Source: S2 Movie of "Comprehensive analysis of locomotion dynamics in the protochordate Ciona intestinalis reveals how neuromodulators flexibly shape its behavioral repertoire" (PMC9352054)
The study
The authors film thousands of larvae of this invertebrate chordate one at a time, extract each animal's midline from head to tail tip, and use its posture and speed to describe how larvae swim, with and without drugs acting on bioamine signalling or light stimuli.

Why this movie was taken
It is the second of two example clips accompanying a search for movements that recur over 1 s and 5 s windows. One larva, with a head and a tail, swims in a circular agarose well (10 mm across, 3 mm deep) in seawater at 14°C. There is no fluorescent marker: a monochrome camera records under infrared light. The paper describes dark-field illumination, but here the larva is dark on a light background. Recording was at 30 frames per second, so 150 frames would be about 5 s if none were dropped; no clock or scale bar is printed. Mean larval length is about 1.33 mm. Whether this larva was untreated, drug-treated or light-stimulated is not stated.

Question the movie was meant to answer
How do the larva's position, heading, speed and tail shape change during this clip?

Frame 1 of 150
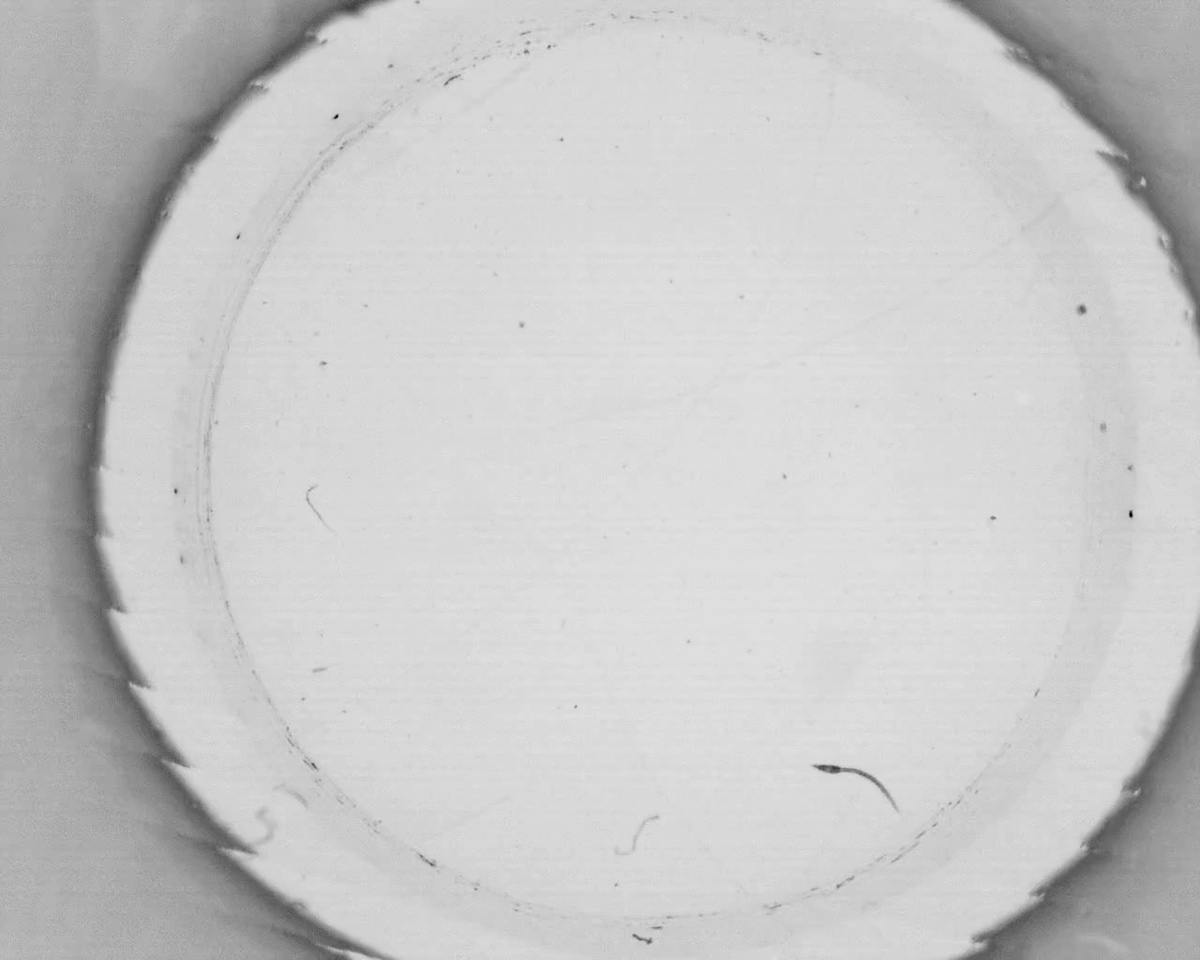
The animal is a Ciona larva, a tadpole-like chordate with a compact trunk that holds the brain vesicle, and a slender tail that does all the propulsion. In the tail, a stiff notochord runs between two bands of muscle cells, known from other work to number about 18 per side. Cholinergic motor neurons of the motor ganglion, behind the brain, drive the muscle, and inhibitory neurons help the two sides contract in turn. The notochord resists shortening, so contraction on one side bends the tail, and bends that travel toward the tip push water backward. Pigmented gravity and light organs feed into this circuit, and bioamines are thought to tune it. The clip asks how tail posture turns into speed and heading.

At the start, the larva lies in open water close to the wall, its trunk pointing away from the nearest stretch of wall. The trunk and tail base are nearly straight, while the rest of the tail curves smoothly to one side in a single C-shaped bend. Muscle on the concave side is probably contracting, but a relaxed tail could also rest curved. One frame cannot tell a swimming stroke from a held posture, nor show speed.

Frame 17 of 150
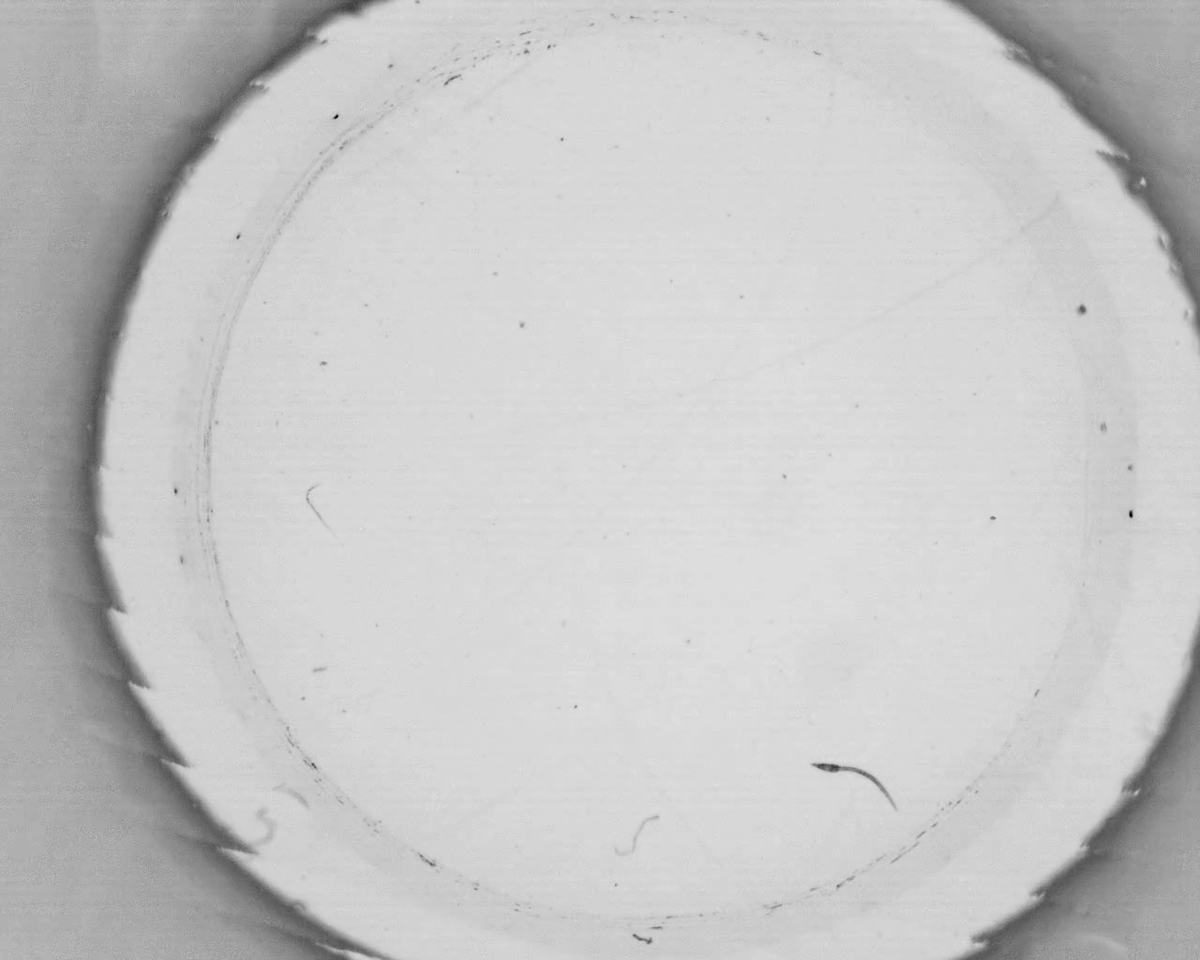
The larva is resting with its tail bent, which settles the question left open at the start: the C-shape is a held posture and not one moment of a swimming stroke. Over roughly half a second, the trunk keeps its heading, the bend stays the same depth on the same side, and the whole body shifts by only about 2% of its length, probably by passive drift. Ciona tails beat many times per second when swimming, so several full strokes would fit in this interval. Beating in step with the camera could mimic a fixed tail, but it would still push the animal forward.

The motor ganglion is therefore probably not driving alternating left-right contraction now. The bend could be held by low, sustained contraction of muscle on the concave side, or it could be the resting curve of the notochord and its sheath with the muscle slack; posture alone cannot separate these.

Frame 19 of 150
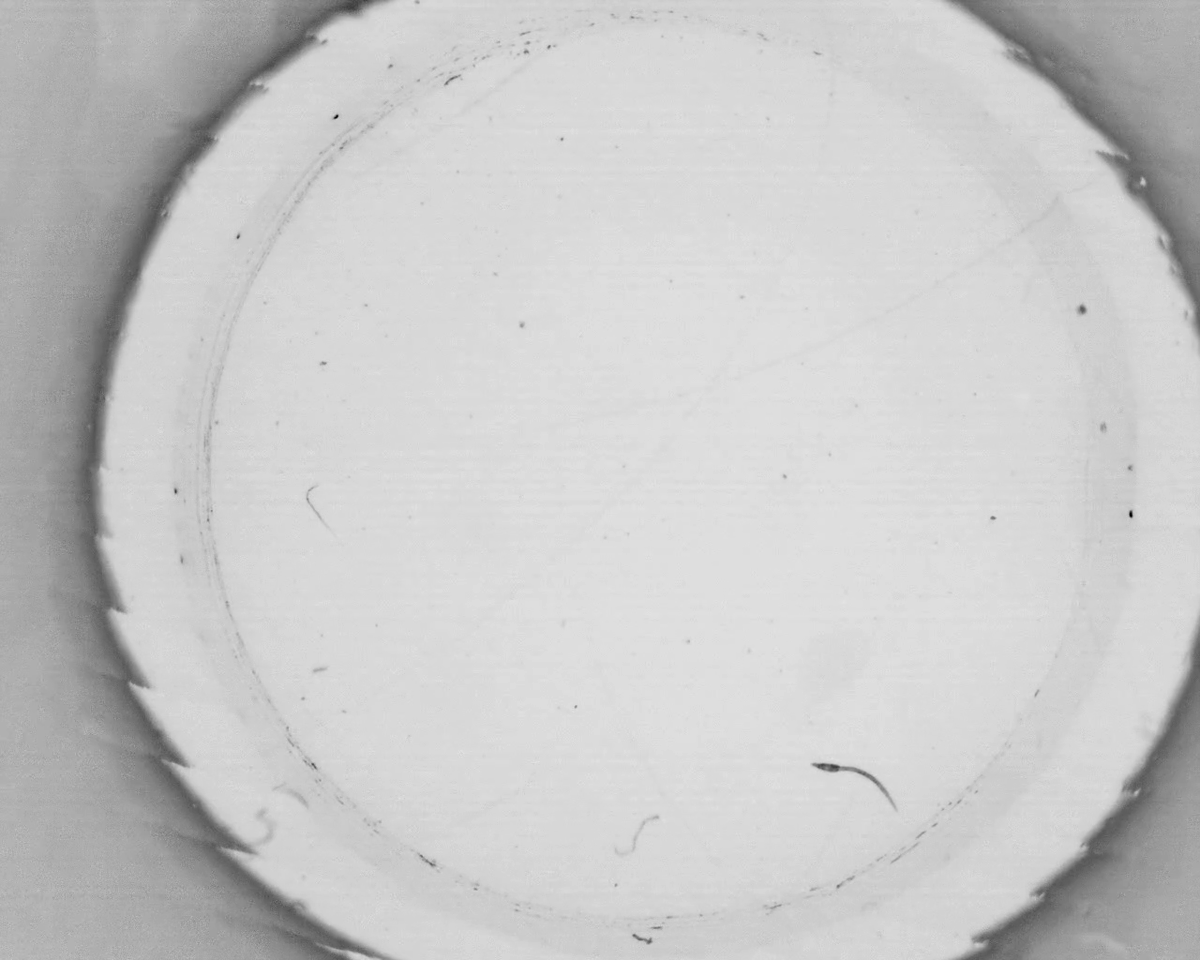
The larva is still resting: across three successive frames, about 70 ms, its trunk keeps the same heading, its tail keeps the same one-sided C-shape, and it makes no measurable headway. Even the slow shift noted earlier is too small to see over so short a time. A swimming tail would probably have gone through a large part of a stroke, or more than one, in this time, so the lack of change from one frame to the next fits a motor ganglion that is not driving alternating contraction of the two muscle bands.

The steadiness also shows no isolated tail flick, which a single one-sided burst of motor neuron activity would be expected to produce. It does not tell us whether the bend is held by weak, sustained contraction or by the passive elasticity of the notochord and its sheath.

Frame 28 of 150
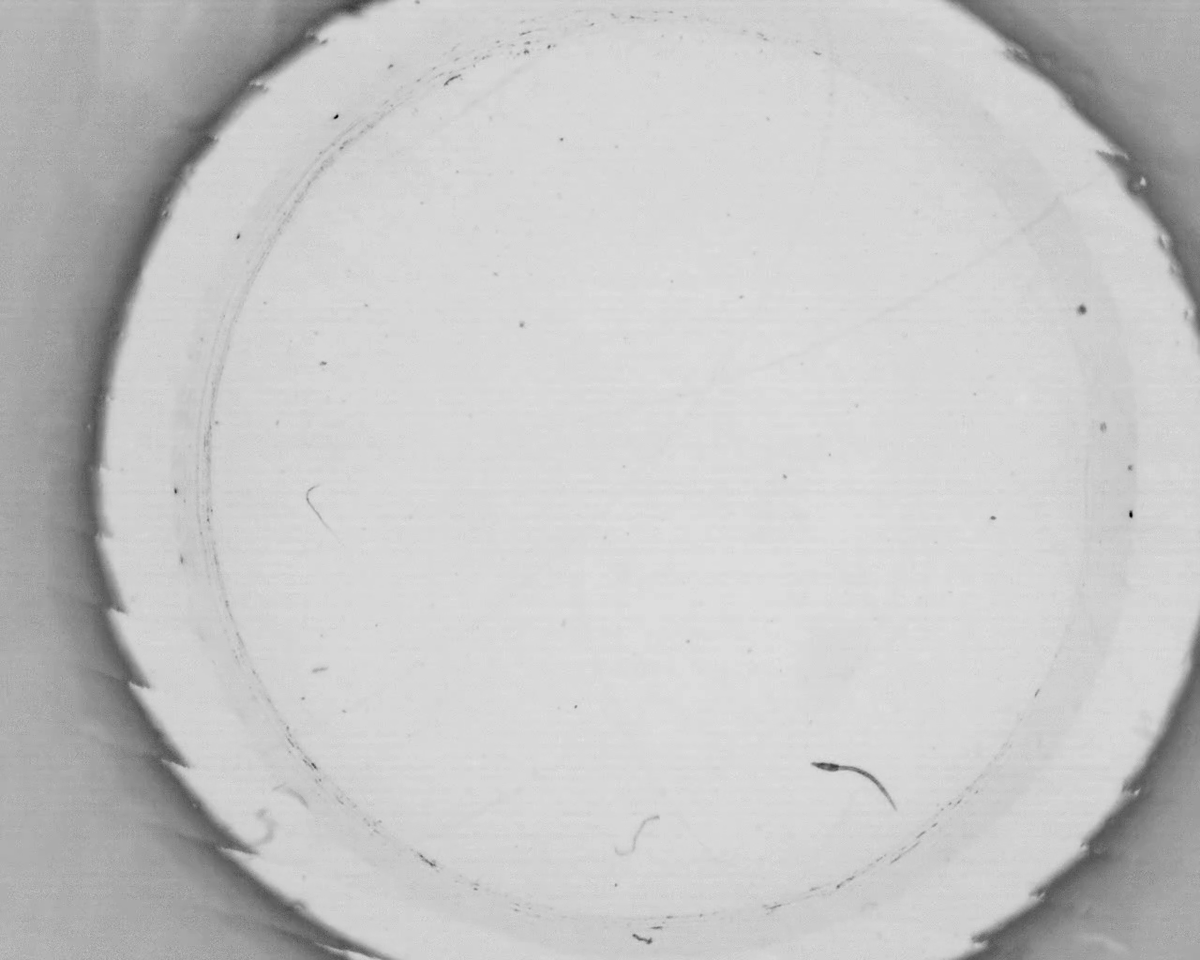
The larva stays at rest for another 0.3 s: its trunk holds the same heading and place, and its tail keeps the same one-sided bend, with no flick or travelling wave. The quiet spell has now lasted about 0.9 s, nearly the whole of the 1 s window used to search for recurring movements, so this pause could count as a behavioural unit of its own and not just a gap between two strokes.

The slow shift seen earlier has hardly continued, which suggests that the water around the larva is almost still, or that the larva is touching the well floor; a view from above cannot show which. With so little flow to deform it, the tail is probably held curved by muscle tone or by the resting shape of the notochord and its sheath, though contact with the floor could also help hold it.

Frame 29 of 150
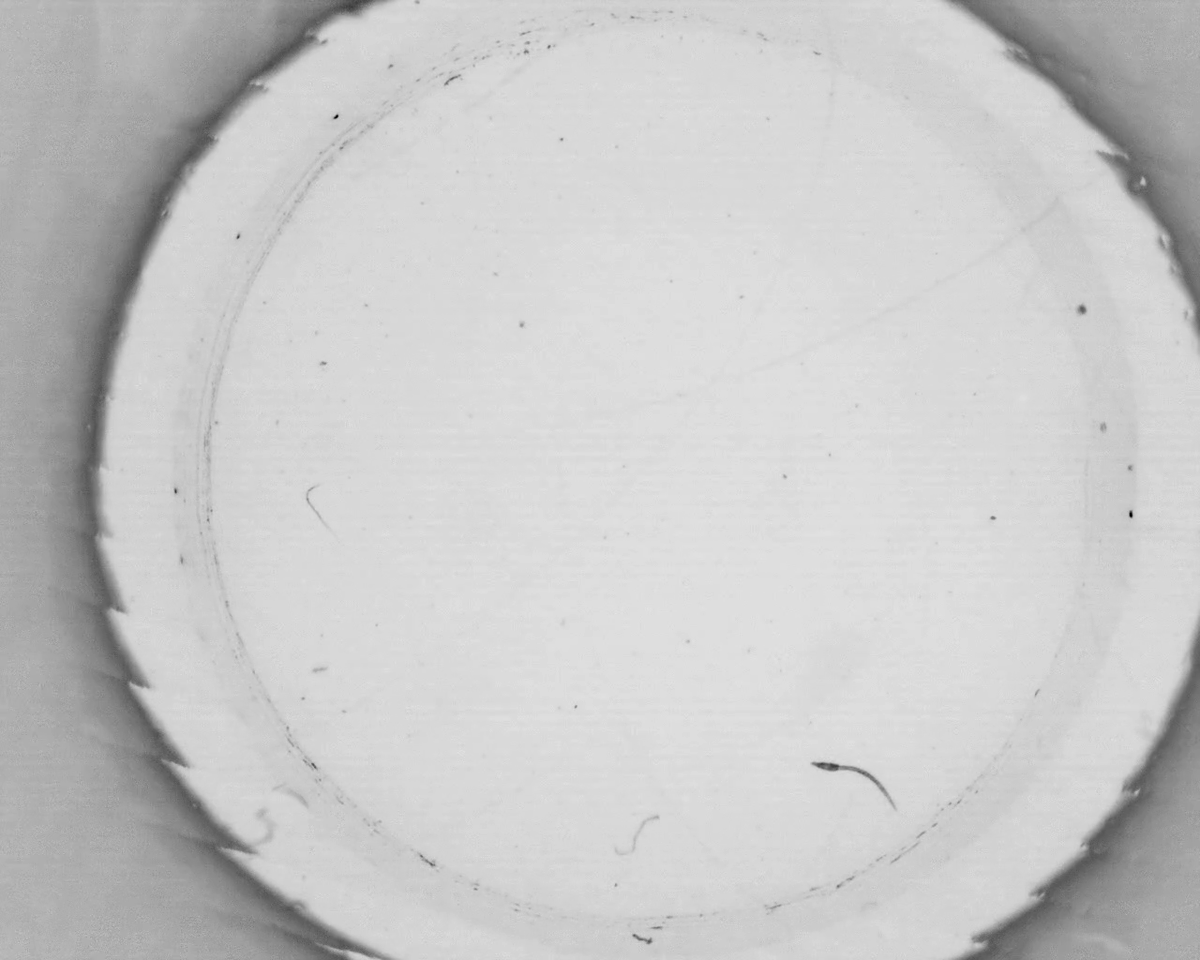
The larva remains at rest: over this single frame step, about 33 ms, its trunk keeps its place and heading and its tail keeps the same one-sided bend from base to tip. The motor ganglion has therefore produced no visible flick or swimming stroke, and there is no sign yet of the tail stiffening or straightening ahead of a new bout. So short a step adds little to the 0.9 s of rest already seen, and it cannot show whether the muscle is slack or weakly active.

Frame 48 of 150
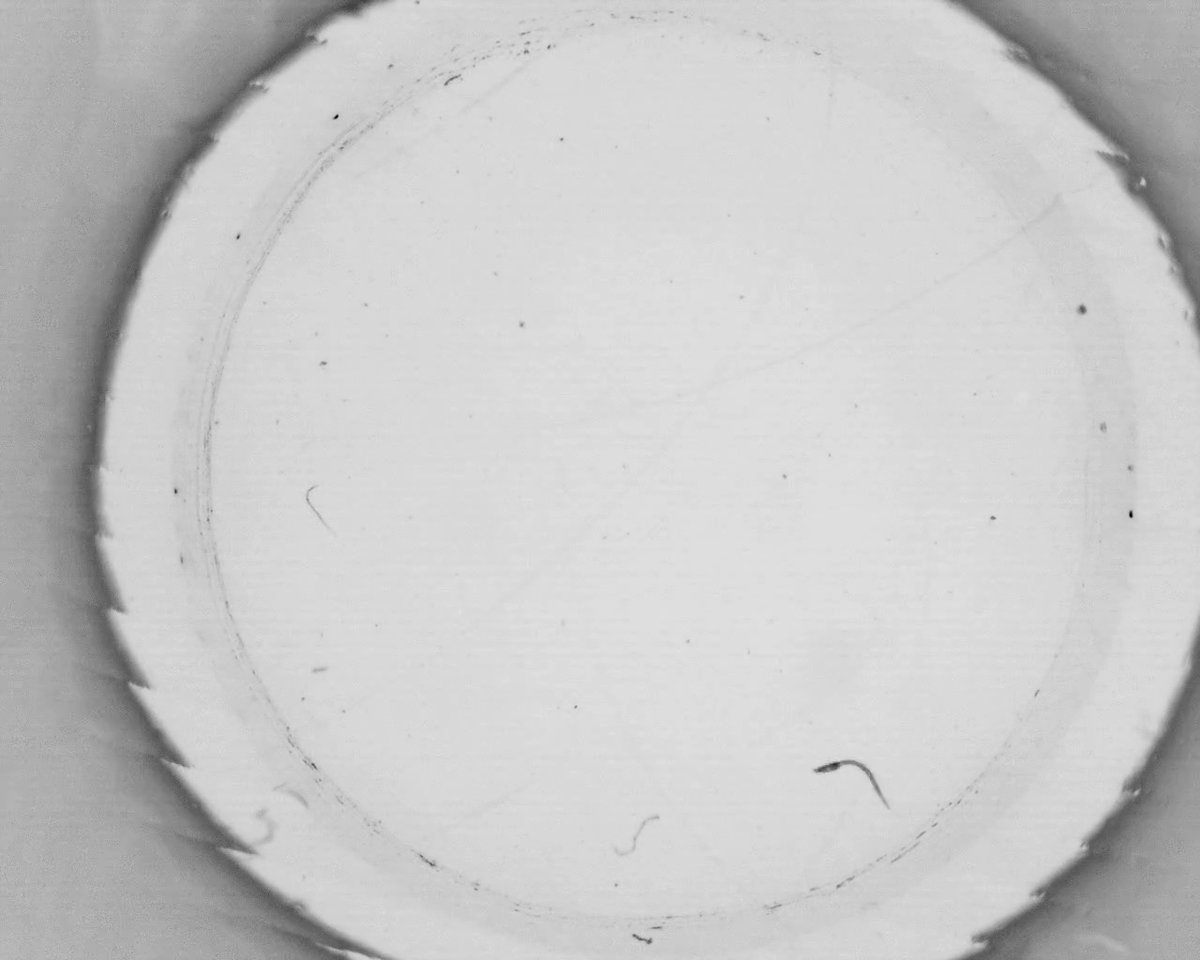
The larva has broken its rest: muscle on the already concave side has probably contracted, most strongly in the front part of the tail. The old posture lasted about 0.6 s more, for just under 1.6 s of quiet in all, and then changed within a single frame step of 33 ms. The bend is now tighter and closer to the trunk, the rear half of the tail is straighter, and the snout and tail tip have both swung toward the concave side.

The trunk has turned by roughly 25-30 degrees but has hardly moved forward, as expected when a free body bends in its middle and both ends recoil. A current would be unlikely to sharpen the bend so locally and abruptly. The motor ganglion has therefore probably sent a one-sided burst to the front tail muscle. The straighter rear could reflect water drag or a bend starting to travel tailward. One posture cannot yet distinguish an isolated flick from the first stroke of a swimming bout.

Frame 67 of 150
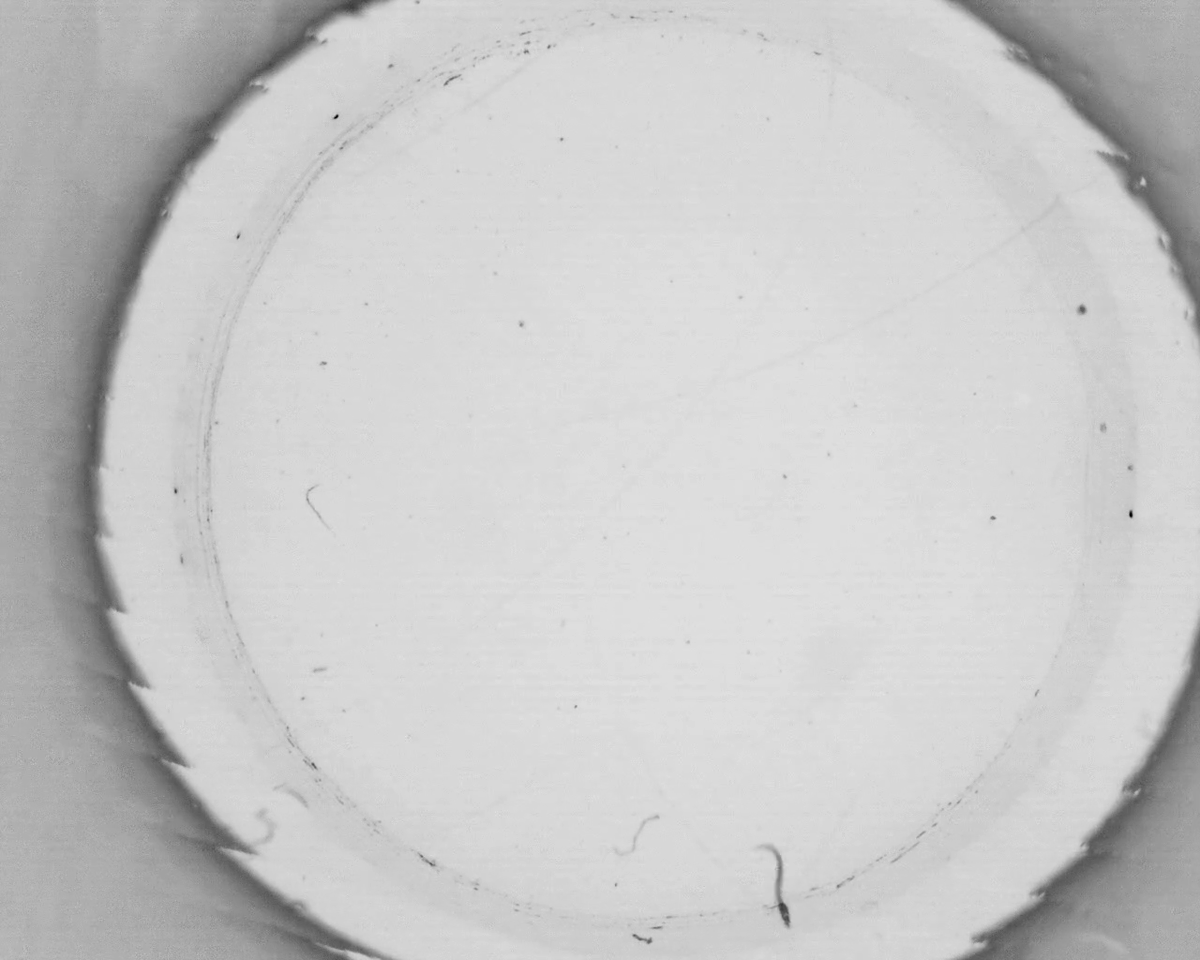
The motor ganglion is now driving a swimming bout, so the bend at frame 48 was its opening stroke and not an isolated flick. Within the next 33 ms that stroke curled the tail into a deep hook on the same side and swung the trunk some 50 degrees further. One frame later the tail was bent the opposite way and the trunk had swung back about 70 degrees. From then on the two sides reversed at every frame, at times with an S-shape along the tail. This fits the two muscle bands contracting alternately while bends pass toward the tip.

The larva has covered about 1.3-1.5 body lengths in 0.6 s, reaching roughly 3 body lengths per second in open water. Averaged over the strokes, its axis has turned about 115 degrees from its resting heading, toward the side of the first bend. The opening strokes account for less than half of this; most came gradually over the later strokes, whose left and right contributions therefore did not quite cancel.

The larva now faces the well wall, its trunk just past the well's edge line. Its snout has stopped advancing over the last 0.1 s although the tail still bends, perhaps because the wall is obstructing it; contact cannot be confirmed from above.

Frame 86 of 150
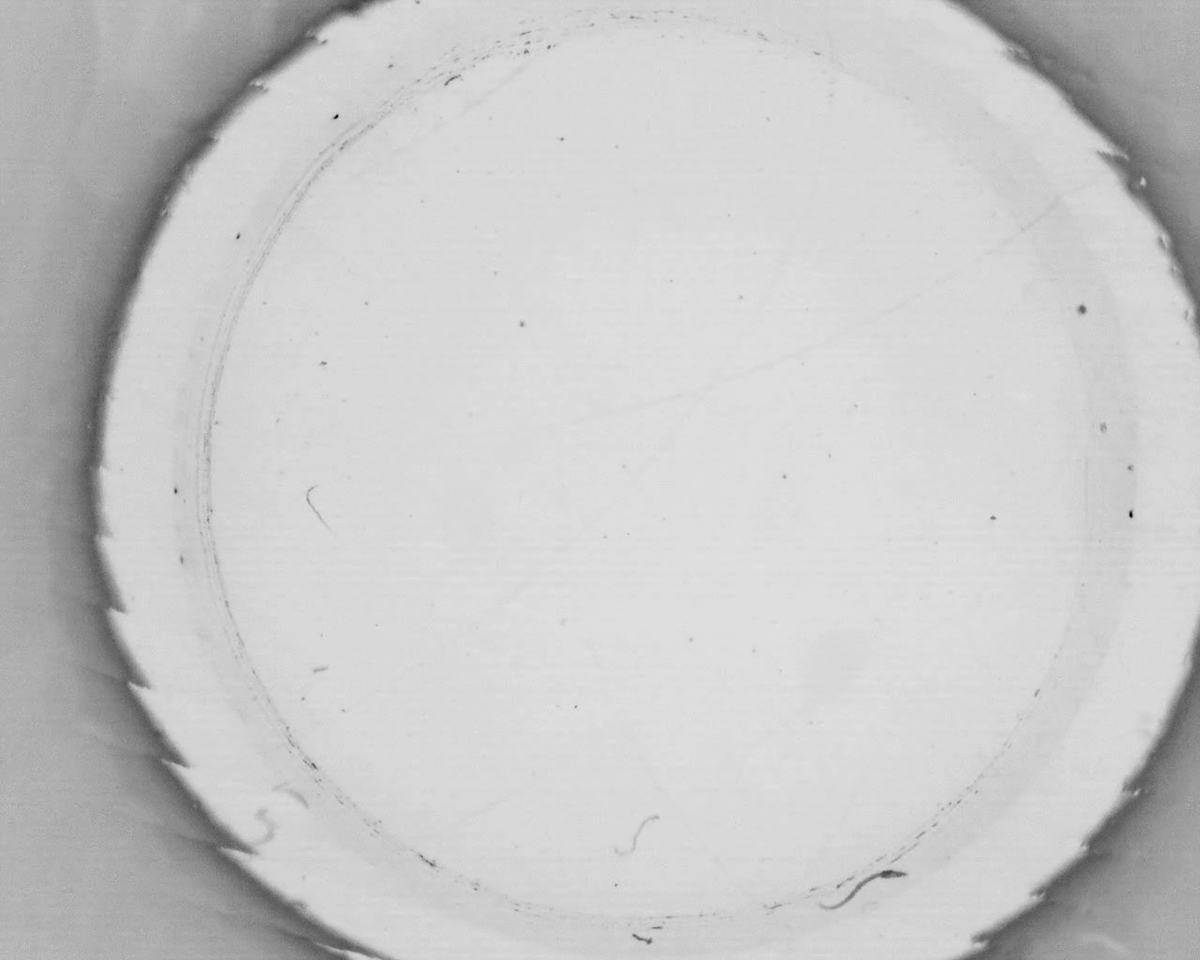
The motor ganglion is still driving the tail, and the larva has turned from facing the wall to swimming along it. The two sides of the tail keep bending in turn, and the tail is now S-shaped, as expected when one bend nears the tip while the opposite bend forms behind the trunk. Averaged over the strokes, the trunk turned through about 90-100 degrees in the first 0.3 s and then held an axis within 5-10 degrees of the rim's direction. The larger swings to either side of that axis, at first over 50 degrees, are recoil from each stroke.

The body has advanced about 0.9 lengths in 0.6 s, roughly two-thirds of the open-water rate. It almost stalled for the first 0.1 s, surged to about 2.6 body lengths per second as it turned along the rim, then slowed again, so less of the tail's work is becoming forward travel. Turning cannot explain the later slowing, which came after the turn; drag near the wall may. The wall could have deflected the snout passively, or stronger contraction on one side could have steered it; contact is not resolved. The larva now lies beyond the edge line, its snout about 0.2 body lengths past it, so any barrier lies farther out.

